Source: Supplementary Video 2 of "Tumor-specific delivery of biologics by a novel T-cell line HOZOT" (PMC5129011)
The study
The authors test whether HOZOT cells, a T-cell line from human umbilical cord blood, can serve as carriers for an adenovirus, OBP-401/F35. The virus has a serotype 35 fibre, which binds human CD46. Its E1 genes are under the telomerase (hTERT) promoter, so replication should depend on telomerase activity. It also carries GFP under a CMV promoter.

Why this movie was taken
It follows three-dimensional tumour spheres of SW620 human colorectal cancer cells after addition of HOZOT cells that had been infected with the virus for 24 h and washed. Green is GFP, which reports cells expressing the viral transgene; it can come from the carrier cells as well as from tumour cells. Grey appears to be the transmitted-light image. One panel, time-lapse confocal microscopy (Olympus FV10i), spanning 5 days after treatment. No clock or scale bar is visible in the first and last frames; the frame interval is not stated.

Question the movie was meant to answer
After virus-carrying HOZOT cells are added, does the GFP signal in and around the spheres change, where and when, and does the appearance of the spheres change?

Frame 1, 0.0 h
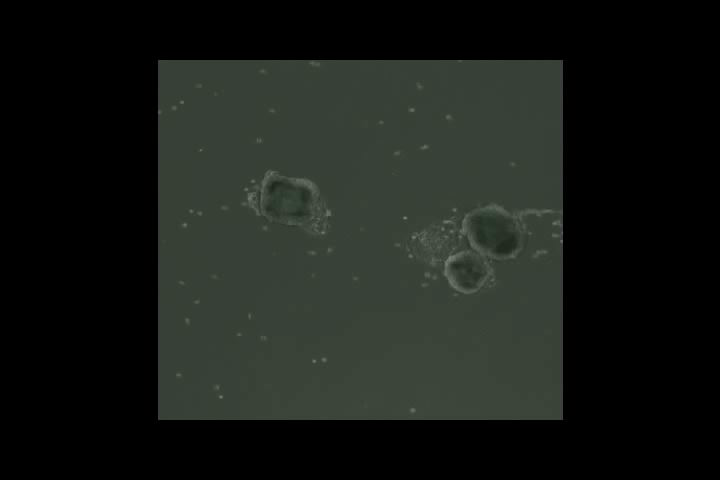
Three SW620 tumour spheres, one alone and two touching, sit among scattered small single cells that are probably the HOZOT carriers, though loose tumour cells or debris could look the same. The spheres are compact: their packed, overlapping cells block transmitted light and leave dark cores inside sharply bounded rims. A flat granular apron lies beside the pair, and smaller fringes flank the lone sphere. These could be the first cells crawling out onto the dish, or shed and poorly attached cells; one frame cannot tell.

The carriers bring in an adenovirus whose serotype 35 fibre binds CD46, a complement regulator found on most human nucleated cells. HOZOT cells are also known from other work to enter tumour cells, so virus could arrive inside a carrier or be released and bind from outside. Once in a telomerase-positive cancer cell, the hTERT promoter should switch on E1, allowing genome replication, new virions and eventually lysis. The CMV promoter drives GFP independently of that switch, so GFP reports transgene expression, not replication itself.

No cell or sphere yet shows distinct GFP above the even background haze. Carriers infected 24 h earlier might already express some, but any such signal is too weak to pick out here. The test is whether GFP appears at the rims, spreads inward, and accompanies loss of compactness.

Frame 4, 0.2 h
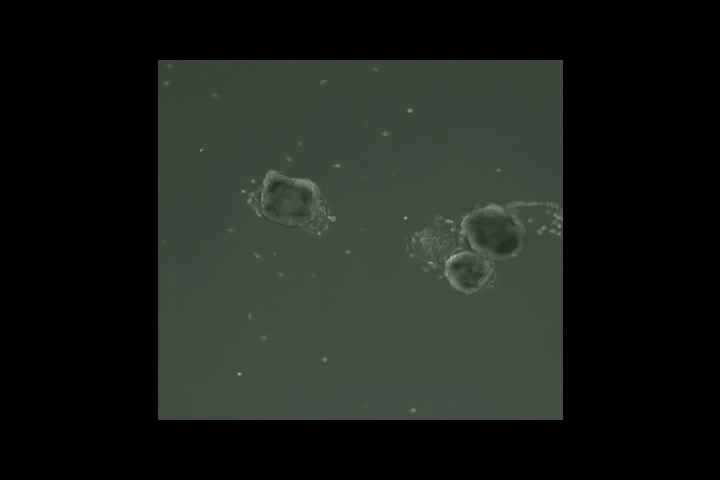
The small single cells, probably the HOZOT carriers, are redistributing around spheres that have not yet changed. Many have shifted or left view, while a few stay in exactly the same spots, so there is a loose population and a settled one. Several rounded cells now gather beside the strand next to the larger paired sphere. T cells often crawl and clump, but drift or settling after addition could do the same, and these frames do not show directed homing to tumour.

The granular apron beside the paired spheres keeps its place, with some small cells now closer to its edge. It is therefore probably attached cells rather than free debris, and a possible early contact site for carriers.

All three spheres keep their dark cores and sharp rims, and GFP is still absent above a uniformly brighter haze. That is expected this early: in other cells, adenoviral entry, nuclear delivery and enough GFP synthesis to see take hours.

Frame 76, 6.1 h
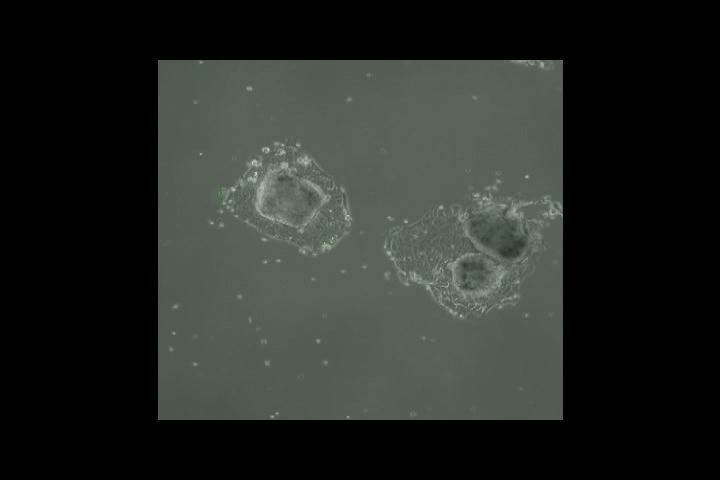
The spheres are attaching to the dish and sending out sheets of cells. A skirt of flattened cells now surrounds the lone sphere, whose covered area has grown about 2.5-fold, and the apron beside the pair has widened and extended around the smaller sphere, so it was probably early outgrowth. This is far faster than division could explain; tumour cells are probably crawling out of the spheres. The lone sphere's core has lightened, consistent with thinning as cells leave; without an untreated control, this should not be read as viral killing.

Small single cells increased about fourfold within an hour, around 2 h, then thinned out in open areas while rounded cells collected on the sheet margins and beside the strand. Settling followed by adhesion, or crawling and capture, would both fit carriers meeting tumour.

By 6.1 h, faint GFP specks are appearing at the sheet margins, clearest at two places on the lone sphere's edge. Almost none of the loose cells shows GFP, apart from one or two that pass through briefly. Free carriers are therefore not an obvious source: newly expressing tumour cells, or carriers stuck to or inside them, are both possible.

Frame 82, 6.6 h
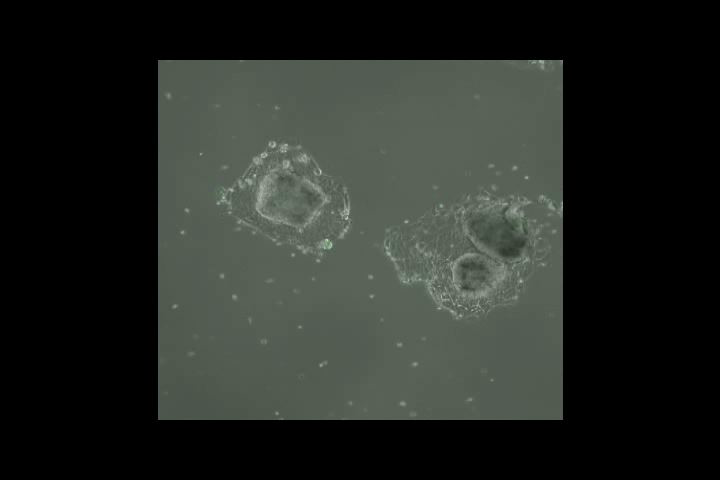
GFP is now distinct in at least one cell, which confirms the tentative specks of my last note. At the lone sphere's sheet margin, a faint, spread patch brightened and then drew together into a compact, rounded GFP-positive body within about half an hour. Rounding thickens a cell and concentrates its GFP, so part of this brightening may come from shape change rather than new synthesis. The cell may be rounding for division, detaching or becoming sick.

This body is roughly twice as wide as most loose single cells, and it began spread out. That fits an infected tumour cell better than a single carrier, though a cell containing a carrier or a small clump is possible.

Weaker GFP persists on the opposite edge of the same sheet, so expression has begun at separate places on the rim. A faint glow on the larger paired sphere shifts its place and brightness from moment to moment over dark tissue, so it cannot yet be called expression. The sheets gained little area, their edges mainly reshaping, and the spheres remain intact, with no visible viral killing.

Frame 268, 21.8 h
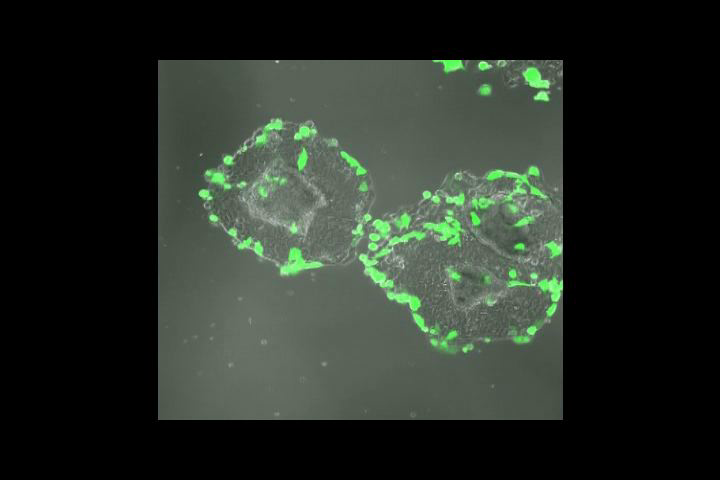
Many tumour cells are now probably expressing the viral transgene, mainly at the free edges of the sheets. GFP patches line parts of both colonies' edges by about 8 h, become bright marginal groups by 10–12 h and nearly ring the colonies by 17 h. A third colony, which spread into the edge of the view from about 4.5 h, turns positive over the same period. Many positive cells are broad, flat and fitted into the sheet edge, and one trails a thin process as it leaves the paired colony for the gap by about 10 h. Loose small cells stay largely GFP-negative. This argues against free carriers as the main source, although some small round positive cells could still be carriers.

GFP appears at separated sites within hours, which fits many early infections better than one spreading focus. Edge cells meet carriers first and may expose more CD46. The sheet interior stays mostly negative, with scattered signal over the spheres; in tumour spheroids of another line, adenoviral GFP was likewise confined to the outer layers, linked to low oxygen inside (PMC13194710).

The sheets keep advancing until the colonies touch at about 20 h, while the paired colony's cores thin and turn angular, consistent with continued emigration. Some flat GFP-positive edge cells later round up, possibly early viral damage or division, but widespread killing is not evident.

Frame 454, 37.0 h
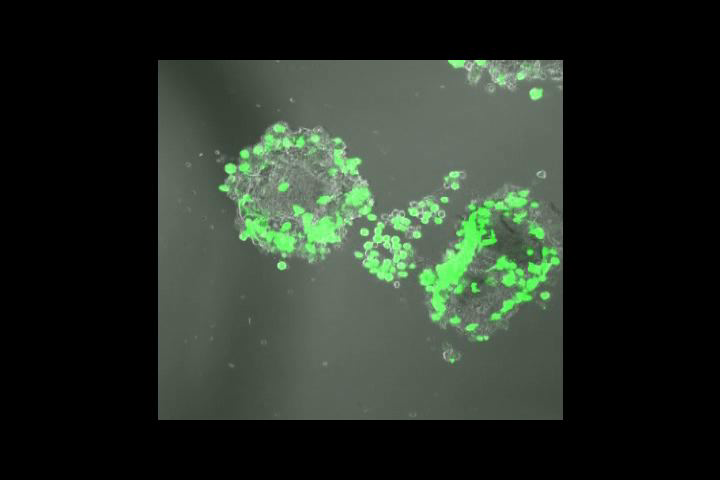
The tumour sheets have stopped advancing and are pulling back, probably as infected edge cells lose their grip on the dish. The reversal begins where the colonies met: from about 23 h cells in that bridge round up, many of them GFP-positive, and by 27 h they are separating and the paired colony's neighbouring margin retreats, opening a hole behind them. The lone colony's sheet stays broad until about 29 h, then shrinks inward. GFP-positive cells still span the gap at 32 h; by 34 h the link has parted, leaving rounded cells behind while the colony edge gathers into a dense GFP-positive band. That suggests contractile tension acting on weakened attachments.

Crowding and thickening explain part of the brighter GFP, but new expression may add to it; much of the interior remains negative. Rounding and detachment at this stage fit adenoviral cytopathic effect, though HOZOT cytotoxicity or culture stress could contribute. Many rounded cells still retain GFP, so their membranes are probably intact: this is loss of adhesion and sheet collapse, not yet demonstrated lysis.

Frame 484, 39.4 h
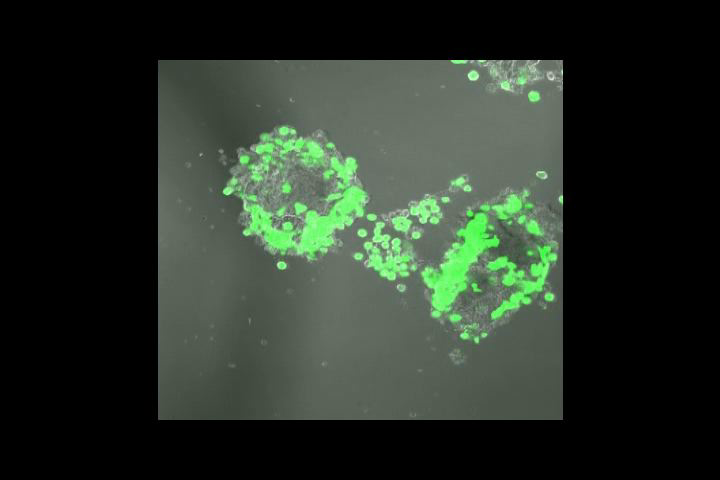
The lone colony keeps contracting, though more slowly than during the bridge collapse, and its infected margin is consolidating. Its outline draws in slightly all round, while two separate GFP-positive groups on the side facing the rounded cells join by about 38.6 h into one thick band, much like the band already lining the paired colony. Edge cells still joined to one another are probably being pulled together as their grip on the dish weakens.

Fainter GFP patches also appear just inside the opposite rim from about 38.2 h. These could be newly expressing cells or positive cells shifted inward by contraction; the centre stays mostly negative.

The rounded cells of the former bridge hardly move and most keep their GFP, so they remain loosely attached and largely intact. The small isolated clump below the paired colony does move: it tumbles, changing its outline every quarter hour, and its GFP speck, smaller than a whole cell, goes out of sight between 37.4 and 37.7 h. The speck probably turned out of focus, so this is not evidence of lysis.

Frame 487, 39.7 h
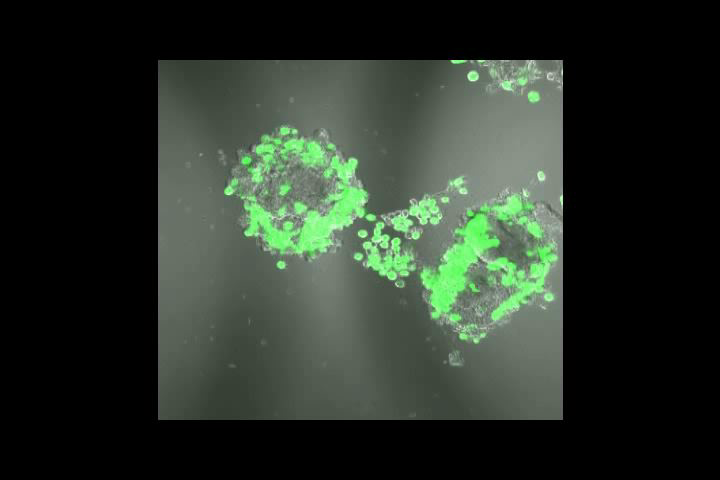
The infected cultures barely change over this quarter hour, so the colonies are in a slow phase after the bridge collapse. Both GFP-positive bands keep their place and extent, and the lone colony's outline hardly moves. Uneven transmitted light now lies over the scene, so slightly paler GFP in places should not be read as lost expression.

The rounded bridge cells stay put and keep their GFP. Thin strands, clearer now, link their cluster to an outlying pair, and another runs from the larger paired sphere to a loose cell that has turned and shifted slightly. These are probably retraction fibres or stretched cell processes, which would fit cells rounding up while remaining tethered.

The granular clump below the paired colony shows no GFP and has turned again, so a positive cell could simply be hidden within or behind it.

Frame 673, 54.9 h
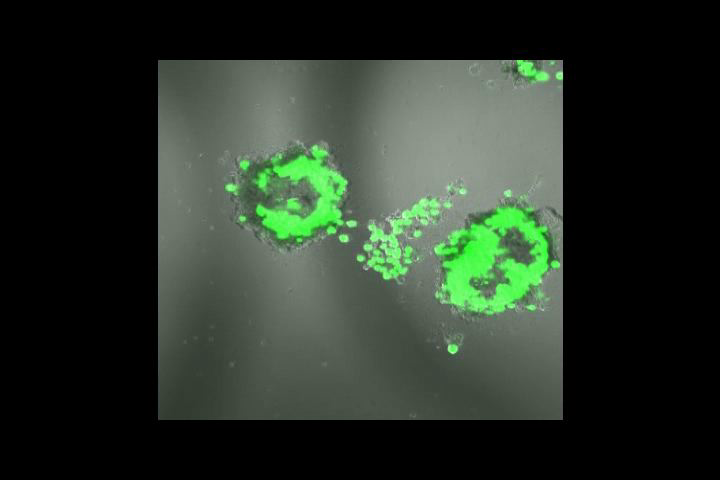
The infected colonies are balling up into thicker masses, probably because cell-cell tension now outweighs the edge cells' grip on the dish. The lone colony contracts until about 47 h, then more slowly, and its scattered GFP-positive groups fuse into an open ring around a largely negative core. The paired colony rounds up too, leaving two negative cores inside nearly continuous GFP. The GFP-positive area changes little after about 43 h while the colonies shrink, so crowding of cells already positive is enough to explain the denser signal; new expression may add to it but is not required. Whether the cores escaped infection is unclear, since thick tissue or focus could hide their GFP.

The best lysis candidate so far is a rounded cell beside the partly visible third colony. It is GFP-positive and round at 45 h, misshapen by 47 h, then wider and evenly pale at about 49 h, and by 50 h only a pale swollen outline remains, which stays in place. That is what swelling and membrane leakage would look like; early loss of membrane integrity is known for another oncolytic group B adenovirus (PMC5363721). The bridge cells, by contrast, mostly keep their GFP.

The tumbling clump below the paired colony shows a bright, round GFP-positive cell from about 42 h, probably one turned into view.

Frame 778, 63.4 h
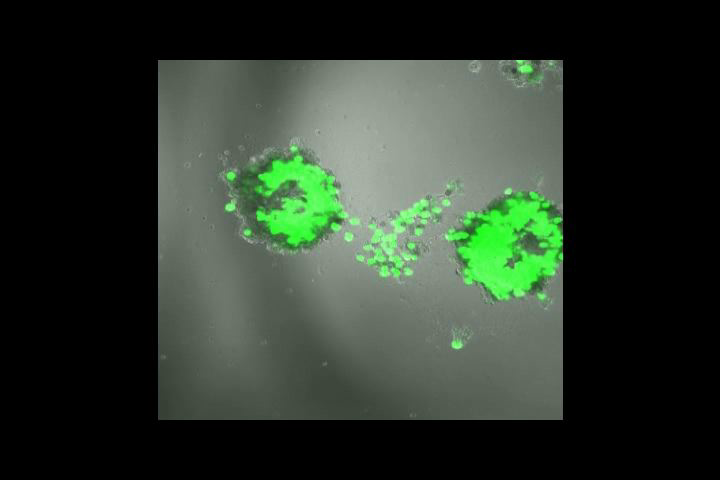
The paired colony keeps compacting into one rounded mass and pulling away from the bridge cells, as its edge attachments give way. Its margins shift together, so the whole body is displaced as well as contracting. Both GFP-negative cores narrow steadily, the lower one to a small cleft, while positive cells also cover more of the lone colony's core. Infolding of infected rim cells over the centre probably explains much of this, though virus spreading inward to new cells would look similar. One side of the lone colony stays largely negative.

Loss of individual infected cells is now more convincing. At the far tip of the bridge, a bright rounded cell pales around 57.7 h and by about 59–60 h only faint, granular remains are left in place, as expected if its membrane leaked. Bright cells of the partly visible colony also disappear, one leaving granular material with diffuse GFP. These fit late viral lysis, but other forms of death are possible. Most bridge cells still retain GFP.

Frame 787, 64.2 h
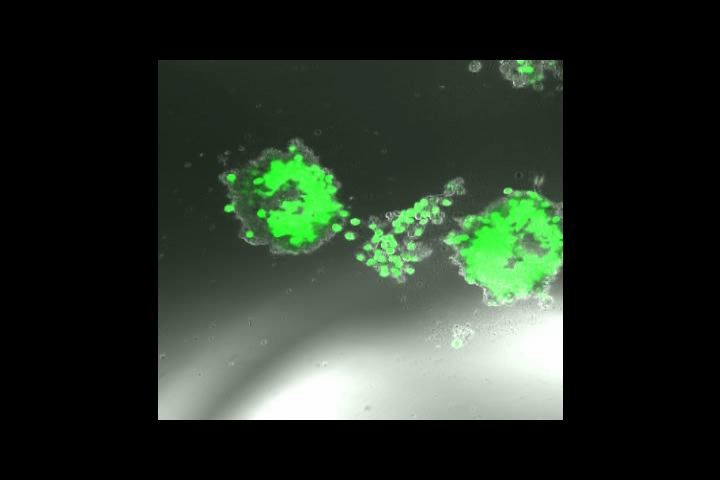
The infected colonies stay in their slow, compacted state over these 50 minutes, with no clear new spread or loss of infection. Both GFP-positive masses hold their size and position, the negative clefts in the paired colony remain open, and the bridge cells keep both their places and their GFP. Compaction and cell death are therefore working over hours, with no sudden collapse here.

A strong shift in transmitted light explains most of the apparent change, so the paler GFP in the cell of the clump below the paired colony is not evidence of leakage.

The altered contrast does reveal a ragged fringe of GFP-poor, rounded and granular material around both colonies, also present among the bridge cells. It probably includes blebbing or dead cells, debris and perhaps uninfected cells or remaining carriers. At the bridge's far tip, the remains of the presumed lysed cell persist with only weak GFP, consistent with lasting damage there but not identifying its cause.

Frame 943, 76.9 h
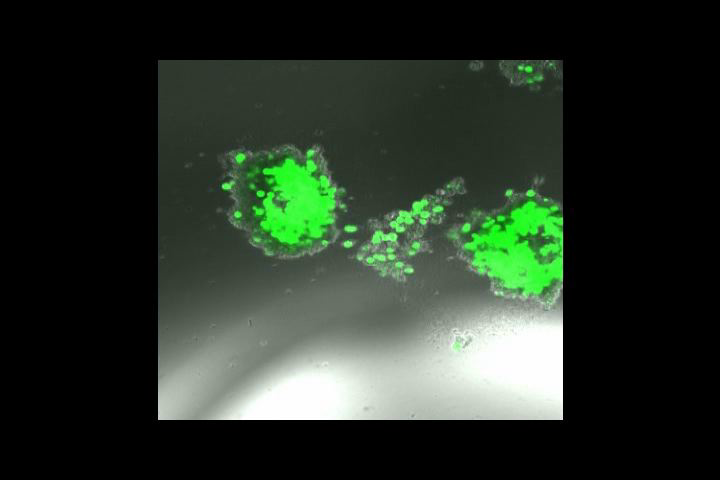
Infected cells are now dying one by one, and the bridge group shows it best. Its GFP-positive area falls steadily, by about a quarter since 64 h, while pale granular outlines remain where the lost cells sat. Neighbours stay bright, so loss of focus or dimmer imaging is unlikely. Cell-by-cell loss of soluble GFP with remains left in place fits membrane rupture late in adenovirus infection, though bystander or HOZOT-induced death could look the same. The partly visible colony likewise dwindles to a few bright round cells.

The paired colony is loosening at its surface. From about 70 h its smooth GFP mass breaks into rounded cells, dark gaps open, and a GFP-poor fringe widens facing the bridge, probably as junctions fail and outer cells die.

The lone colony holds still until about 74 h, then turns as one body by roughly 25° within two and a half hours and stops, its marginal cells shifting together, so few dish attachments remain. Its central cleft narrows, but one side stays largely negative, so tumour-wide infection is not shown.

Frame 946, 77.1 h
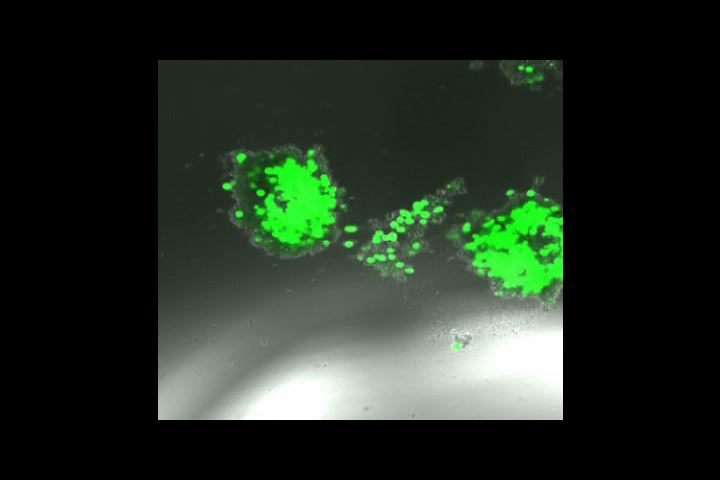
The infected cultures barely change over this quarter hour, so the loss of cells and of cohesion is a process of hours, with no sudden collapse. Both colonies keep their GFP-positive masses, and the remaining bridge cells keep their places and their GFP, with no clear new loss among them. Small differences in brightness between neighbouring cells are no larger than their usual fluctuation.

The lone colony's positive cells shift very slightly together, as its turning comes to rest, consistent with a weakly attached body, and its GFP-poor side does not fill in. In the clump below the paired colony, the round cell still holds its GFP and stands out a little better as the transmitted light around it darkens. Its earlier paleness therefore came from glare and was not leakage.

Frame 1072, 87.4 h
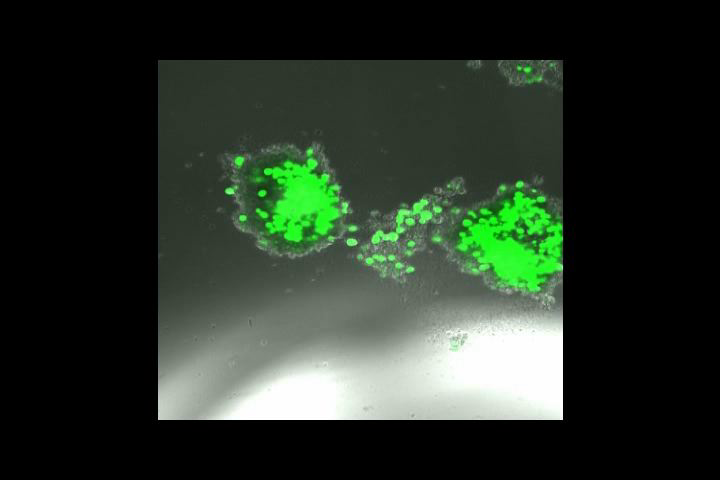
The paired colony is coming apart as a tissue while most of its infected cells still hold GFP. Its upper part, once nearly continuous, breaks steadily into separate rounded cells with widening dark gaps, and its loosened edge spreads back toward the bridge until their ragged fringes nearly touch. Failing cell-cell junctions would release the tension that had kept it compact. The lower part stays packed and its small cleft closes by about 84 h, so dissociation is uneven.

The lone colony's GFP-positive mass shrinks by about a tenth within a nearly unchanged outline, its cleft filling as the GFP-poor side widens. Cell loss, further packing or tilting could each contribute; new infection of that side is not evident.

In the clump below the paired colony, the round cell loses its smooth outline and turns granular from about 82 h. That change in texture suggests damage, but glare has nearly saturated the light there, so its fading GFP cannot be taken as membrane rupture. The bridge cells pause in their decline: almost none is lost over these ten hours.

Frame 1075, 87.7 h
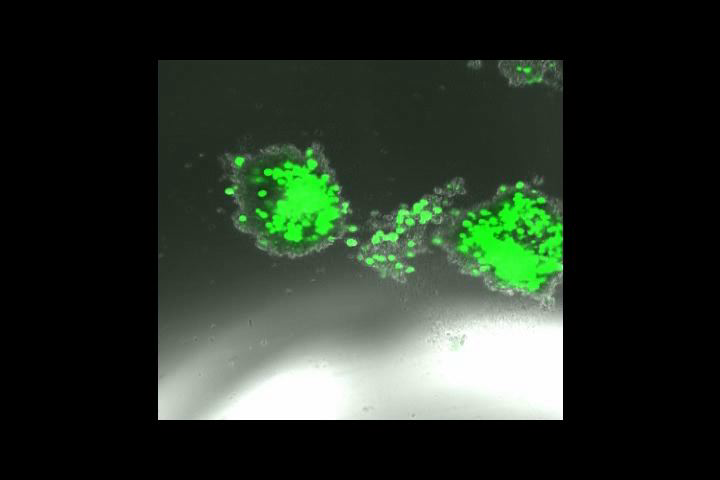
The infected colonies hold their state over this quarter hour, so the dissociation of the paired colony and the loss of infected cells remain processes of hours. Both GFP-positive masses keep their extent, the loosened upper part of the paired colony stays as separate rounded cells above the packed lower part, and the GFP-poor side of the lone colony does not fill in. Nearly all bridge cells keep their places and GFP. One weak cell at the end facing the lone colony may be fading, and small positive cells on the paired colony's lower edge shift slightly, but slight changes in depth could explain both.

The clump below the paired colony pales abruptly, but the transmitted light there has brightened again and washes it out. A drop this sudden fits glare better than leakage; its granular texture still suggests damage, but GFP loss there cannot be judged now.

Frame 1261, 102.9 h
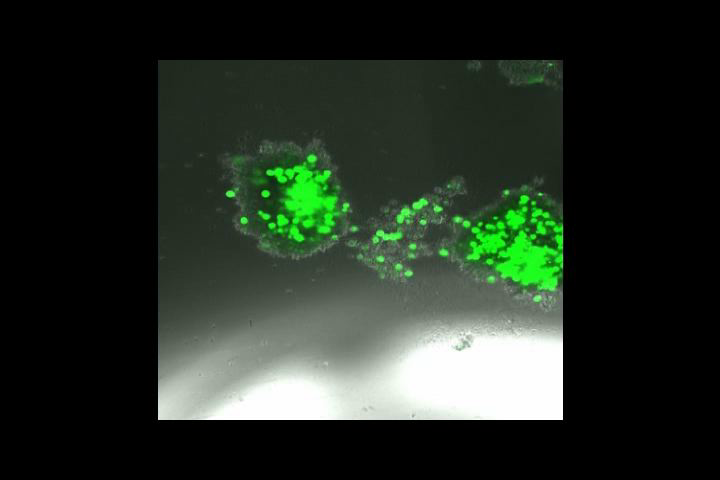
Infected-cell loss has now reached the bodies of both colonies, and dissociation of the paired colony extends into the part that had stayed packed. Its lower GFP-positive mass frays steadily as dark gaps open, while positive cells higher up become fewer and more isolated. The lone colony's positive mass also shrinks and separates into round cells inside a nearly unchanged outline. That favours cell loss over the further packing I offered earlier, though tilting remains possible.

Individual cells fade at different times while neighbours stay bright, which argues against general dimming. A bright cell at the bridge's end facing the lone colony is gone by about 95 h, leaving a pale outline. Another on the lone colony's far rim becomes a weak, diffuse patch by about 100 h. The partly visible colony loses its last large bright cells by 102.9 h. Membrane leakage late in adenovirus infection fits best, but bystander or HOZOT-induced death, or defocus for single cells, is not excluded. Many cells still retain GFP, and the lone colony's GFP-poor side shows no clear new infection.

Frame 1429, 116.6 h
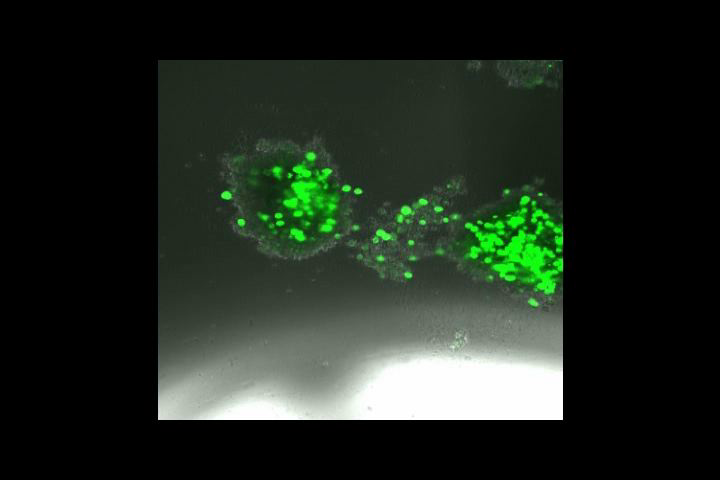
Infected cells are still being lost one by one, and both colonies are losing cohesion as tissues. The paired colony's lower GFP-positive mass opens steadily into short chains and single cells, and the lone colony's bright core thins by about a quarter into separate round cells inside an almost unchanged outline. On the lone colony's side facing the bridge, two GFP-positive cells come to lie outside the fringe, one from about 114.3 h and the other from 116.2 h. Each appears at nearly full brightness within a quarter hour, so they arrived already positive. They were probably shed from loosened tissue and drifted or sank into place, and did not switch on GFP there.

At the bridge, the cell next to the paired colony dims to a diffuse patch by about 107–110 h while neighbours stay bright, again fitting membrane leakage late in infection. The glare has receded from the clump below, which shows only weak, granular GFP and is shrinking, so its round cell has lost its GFP or gone, cause unproven.

Many cells still retain GFP. The lone colony's GFP-poor side gains none and loses its one bright isolated cell abruptly at about 104 h, more like detachment than slow leakage. Neither complete killing nor complete infection is shown.

